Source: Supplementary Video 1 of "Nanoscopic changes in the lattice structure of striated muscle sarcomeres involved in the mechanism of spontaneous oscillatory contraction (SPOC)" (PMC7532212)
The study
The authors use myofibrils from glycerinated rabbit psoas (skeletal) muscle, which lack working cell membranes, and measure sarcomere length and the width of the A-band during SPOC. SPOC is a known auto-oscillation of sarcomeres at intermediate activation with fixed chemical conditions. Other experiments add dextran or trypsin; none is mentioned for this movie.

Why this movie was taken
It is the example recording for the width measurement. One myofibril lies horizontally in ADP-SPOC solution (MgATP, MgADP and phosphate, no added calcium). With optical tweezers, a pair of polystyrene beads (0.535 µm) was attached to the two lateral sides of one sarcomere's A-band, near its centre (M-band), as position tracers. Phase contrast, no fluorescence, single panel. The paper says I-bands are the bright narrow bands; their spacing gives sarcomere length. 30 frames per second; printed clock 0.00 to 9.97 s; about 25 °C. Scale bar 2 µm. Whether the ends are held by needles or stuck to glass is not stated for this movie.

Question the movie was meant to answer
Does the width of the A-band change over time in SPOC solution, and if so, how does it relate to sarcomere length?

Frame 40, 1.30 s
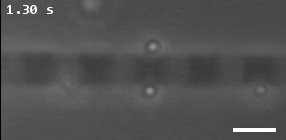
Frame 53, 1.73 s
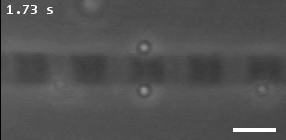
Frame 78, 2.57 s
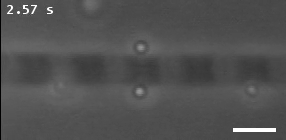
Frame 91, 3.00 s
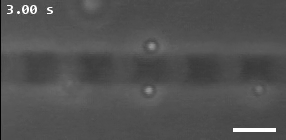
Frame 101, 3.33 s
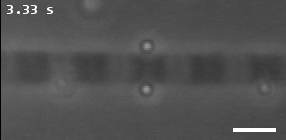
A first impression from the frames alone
The two sides of the marked A-band open in sequence, but this does not yet separate half-sarcomere from whole-sarcomere yielding. Seen: in all five complete waves the far-side spacing opens about 0.1 s before the lone-bead-side spacing. The notes lean toward half-sarcomeres releasing separately. However, each M-to-M spacing contains one half of each of two sarcomeres across a Z-line. Whole sarcomeres yielding one after another at roughly 12 per second would also delay adjacent spacings by about 0.08 s. The discriminating sign is shape: symmetric whole-sarcomere yielding should open each spacing in two steps, while half-by-half release should displace the A-band off-centre between its Z-lines.

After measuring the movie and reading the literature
Neighbouring muscle units lengthen in turn, left to right
In five of five waves in one muscle fibril, the segment left of the bead-marked band stretches about a tenth of a second before the one on its right; this is the known travelling wave of this preparation, and the movie is too blurred at that moment to show whether each unit gives way as a whole or half by half.

The test that could settle half versus whole sarcomeres, following the M-band between two Z-lines while a sarcomere yields, failed in this movie. What stands is narrower: in one myofibril, the spacing left of the bead-marked A-band opened before the spacing on its right in five of five waves, by 0.088 s (SD 0.017). The same order appears in all three neighbouring pairs, 15 of 15 intervals, and in sarcomere lengths taken I-band to I-band as the paper does, 0.084 and 0.082 s, 10 of 10. So it is not special to the marked A-band; it is a wave running left to right. Its size is less sure than its order: with the beads as the M-band the delay becomes 0.36 s, and single edges of the outer pairs scatter down to 0.008 s.

The first reader said timing cannot tell half from whole sarcomeres, and that is right. The shape test offered in its place would not tell either at this speed. Openings take about 0.2 s, more than twice the delay, so a simple model gives one smooth rise for both schemes. Evenly timed half-by-half release would move the M-band only about 0.02 µm, half a pixel. At that very moment the Z-line fades and A-bands 3 to 5 seem to shrink by 0.01-0.12 µm in 5 of 5 waves. Thick filaments do not shorten like that (established knowledge), so it is image bias, mostly larger than the signal; A1 does not show it and A2 only in 3 of 5.

Part of the smear may be sideways shear. It is seen in 5 of 5 waves in A2, A3 and the beads, but in 3 of 5 in A1 and A4, and time lags between upper and lower sides are near zero except in A2. Its cause is untested.

The source paper describes lengthening that passes 'one by one', maps it in other myofibrils, says bead-bearing ones travel as usual, plots one sarcomere for this movie, and says that how the wave crosses adjacent half-sarcomeres is not known. Models already use half-sarcomere units; heart cells show similar sequential shifts.

A real, repeatable, already known wave, in one myofibril. The half-sarcomere question is open in the source paper and this movie cannot close it; labelled Z-lines and M-bands with faster imaging could.

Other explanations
1. Half-by-half release with an off-centre M-band (about 35% as true mechanism). For: published simulations use half-sarcomere units (PMC6597731); a fitted M3 offset of -0.10 to +0.03 µm appears near yield. Against: it coincides with lost Z contrast and an unphysical +0.14 µm jump. Not excluded, not supported.
2. Whole-sarcomere symmetric yielding (about 35%). For: fitted Z lies 0.07-0.12 µm right of the M-M midpoint around yield in 3 of 3 I-bands (cycle averages), the sign expected if the left sarcomere opens first. Against: half-by-half release predicts the same sign, and the size exceeds both predictions (0.016-0.04 µm for rises of 0.12-0.17 s). Not excluded. The remaining 30% is mixed or different across the width.
3. Tracking or optical artefact makes the order (under 3%). Against: three ways of marking position give the same order for the marked pair, 5 of 5 each (edge centres a check, single edges a check, I-bands).
4. Sideways shear makes the order (under 5%). Shear is seen: upper minus lower position rises in 5 of 5 waves for A2 (0.09-0.20 µm), A3 (0.04-0.07 µm) and the bead pair (0.01-0.10 µm), but in only 3 of 5 for A1 and A4. It can add smear; the M3-M4 timing is the same in all five strips within 0.02 s, so it does not explain the order.

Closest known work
Nearest: PMC7532212 (source, opened): the same wave, defined in text and mapped in other myofibrils (Figs 4B, 5B). Left as new: only the numbers for this movie (0.08-0.09 s per sarcomere for the marked pair) and the showing that it cannot settle the half-sarcomere question.
PMC6597731 (opened by keyword): simulated lengthening waves along 40 half-sarcomeres coupled by lattice spacing; model, not measurement.
PMC7687892 (opened by keyword): five consecutive sarcomeres in warmed rat heart cells, minima and maxima shift gradually from one to the next; other cell and temperature.
PMC13542557 (not opened, abstract opening only): neighbour phase relations in cardiomyocytes, whole sarcomeres.
Older SPOC papers and the quick-stretch coordination paper that I recalled did not come up and are untested leads.

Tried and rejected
Z-line tracking on cycle-averaged, centred I-bands: it finds the Z-line after yield (contrast up to about 0.9) but loses it in the yield frames, so no M-band offset is claimed. Bead pair as M-band marker for timing: rejected because it moves by about ±0.13 µm against the A-band centre; which of the two is the truer M-band was not established. Five-row strips: M3-M4 agrees throughout, M2-M3 in the two lowest strips does not (0.19-0.24 s before the M3-M4 reference, SD 0.07-0.10), so no delay across the width is claimed. Two steps in the mean rise: none seen, not discriminating. My earlier wording that A-bands 2 to 4 shear in each wave is withdrawn: A4 does so in 3 of 5.

